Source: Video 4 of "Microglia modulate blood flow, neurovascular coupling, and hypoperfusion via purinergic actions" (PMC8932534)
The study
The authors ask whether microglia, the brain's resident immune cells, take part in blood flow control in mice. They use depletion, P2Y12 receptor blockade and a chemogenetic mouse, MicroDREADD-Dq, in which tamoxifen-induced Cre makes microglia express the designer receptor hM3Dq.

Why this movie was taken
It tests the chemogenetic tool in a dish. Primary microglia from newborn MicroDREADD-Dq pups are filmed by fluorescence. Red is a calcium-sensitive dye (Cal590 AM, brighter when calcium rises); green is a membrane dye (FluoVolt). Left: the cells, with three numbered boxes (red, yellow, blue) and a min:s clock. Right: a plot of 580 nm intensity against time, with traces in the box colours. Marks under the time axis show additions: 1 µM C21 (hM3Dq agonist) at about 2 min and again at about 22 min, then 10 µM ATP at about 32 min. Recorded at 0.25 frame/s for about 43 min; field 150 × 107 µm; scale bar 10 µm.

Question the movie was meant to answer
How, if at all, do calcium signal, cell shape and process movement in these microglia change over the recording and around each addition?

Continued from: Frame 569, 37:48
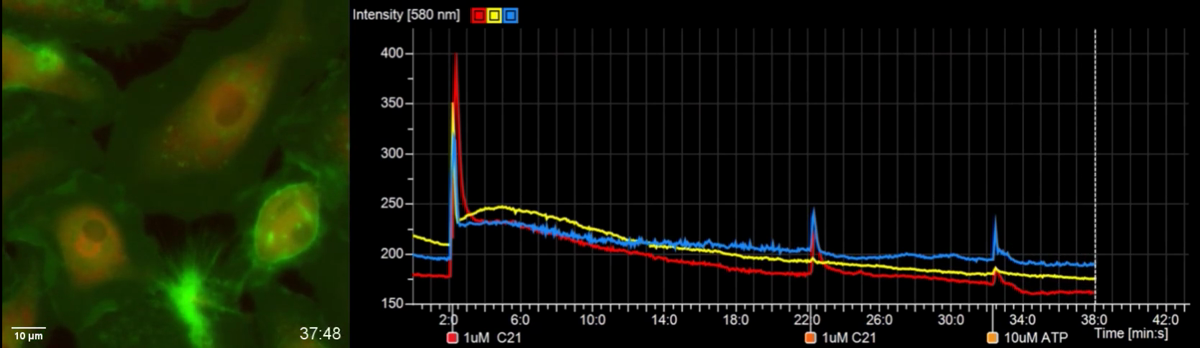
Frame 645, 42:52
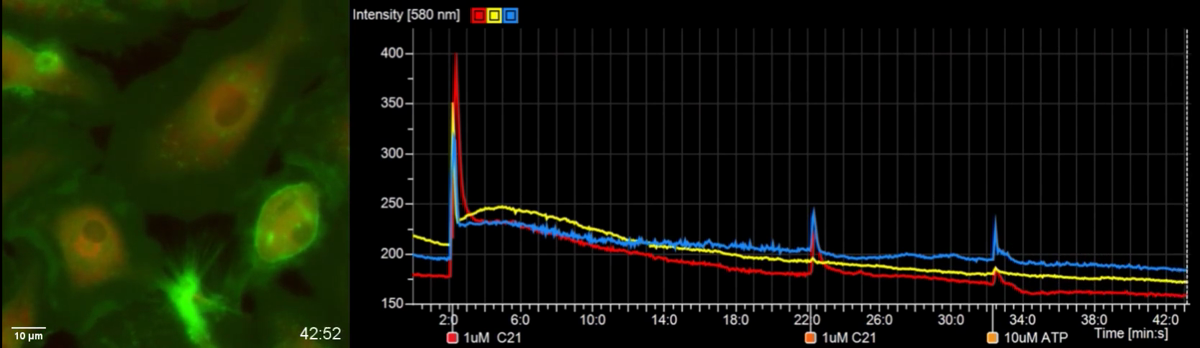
The microglia end the recording calcium-quiet, with no delayed ATP response or spontaneous transient. Cal590 drifts down slowly in all three cells, from about 161 to 158 in cell 1, 175 to 172 in cell 2 and 190 to 184 in cell 3, probably mostly through dye loss or bleaching. Cell 1 never recovers from its undershoot, which makes briefly stimulated pumps less likely than a lasting change in dye, thickness or focus.

The edges are at their quietest, exchanging area at under a fifth of the pre-C21 rate. The neighbour between cells 2 and 3 keeps a compact FluoVolt-bright tuft with radiating spikes and thickens along the slender process, so ATP started no sustained outgrowth. The bright ring in the body left of cell 1 opens a clearer centre.

Overall, the two ligands sort the cells: cells 1 to 3 answer C21 strongly once and ATP weakly, while edge cells ignore C21 and answer ATP strongly. This internal contrast supports receptor specificity, although no vehicle or hM3Dq-negative culture is shown. Shape is not independent of the drugs: a spreading burst follows the first C21 dose by half a minute and one tuft loosens after ATP. The long decline in edge turnover starts only after the first dose, but illumination and time could contribute.

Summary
Some of these cultured microglia presumably link engineered hM3Dq to Gq, phospholipase C and IP3-triggered calcium release, while actin remodels their edges. Before treatment, calcium is quiet but the margins ruffle vigorously. Within 8 seconds of the first C21 dose (02:04-02:12), Cal590 surges in cells 2 and 3; cell 1 peaks slightly later, and all three peak near 320-400. Bodies at the field edge do not respond. An elevated phase lasts beyond 06:52 and wanes through 17:00, suggesting entry or continued IP3 signalling. From about 02:30, smooth lamellae erupt, and four gaps between cells lose over a quarter of their area by 04:36. Edge turnover then falls steadily, to about a fifth of its starting rate by 31:56. The second C21 dose (about 22:00) evokes small pulses in cells 1 and 3, almost nothing in cell 2, and no spreading. ATP (about 32:00) reverses the pattern: the edge cells flare while cells 1 to 3 respond weakly. FluoVolt also jumps by 13-18% in thin sheets for up to about a minute, probably depolarisation. The neighbour between cells 2 and 3 spreads, withdraws into a spiky tuft, and loosens briefly after ATP.

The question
For calcium the answer is clear: all three boxed cells rise strongly after the first C21 dose (02:12-02:44), weakly and unequally after the second (22:04-22:28), and weakly after ATP (32:04-37:48), with no visible spontaneous surges. Edge cells that ignore both C21 doses but answer ATP act as an internal control, favouring receptor-driven C21 signals over pipetting. For shape and processes, a spreading burst follows the first C21 dose by about 30 seconds, and process movement then declines about fivefold; cell bodies change little. The decline begins after C21, but only two minutes of baseline precede it, and light or time could contribute. In the study's separate phase-contrast film, edges moved steadily for about 19 minutes, then slowed about threefold starting some four minutes after C21, which supports a drug effect. ATP does not restart movement, apart from one loosening tuft. Without vehicle, hM3Dq-negative or calcium-free controls, specificity and calcium source remain inferred; declining baselines probably include dye loss.

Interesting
1. C21 and ATP sort the cells into complementary groups: C21 responders barely answer ATP, and C21-silent cells answer it strongly. The silent cells probably lack hM3Dq; the responders may have depleted stores or cross-desensitised Gq signalling, though receptor expression could differ. Confidence: high for the pattern, low for the cause. Test: label hM3Dq after filming, give ATP first in separate dishes, and measure stores with thapsigargin in calcium-free medium.

2. ATP raises FluoVolt even in cell 1's sheet, where Cal590 barely moves, whereas neither C21 dose does. ATP probably opens P2X channels, so purinergic receptors can still work when calcium release is weak. Confidence: moderate, since pipetting is uncontrolled. Test: vehicle addition, a P2X4 blocker and patch clamp during FluoVolt imaging.

3. Gq activation may first push lamellae out and then quieten the edges, two opposite effects on different timescales. The second dose gives little calcium and no spreading, so the burst may need a large signal. Confidence: moderate for the timing, low for causation. Test: longer baselines with vehicle and hM3Dq-negative cells, with and without BAPTA-AM or PKC inhibition.

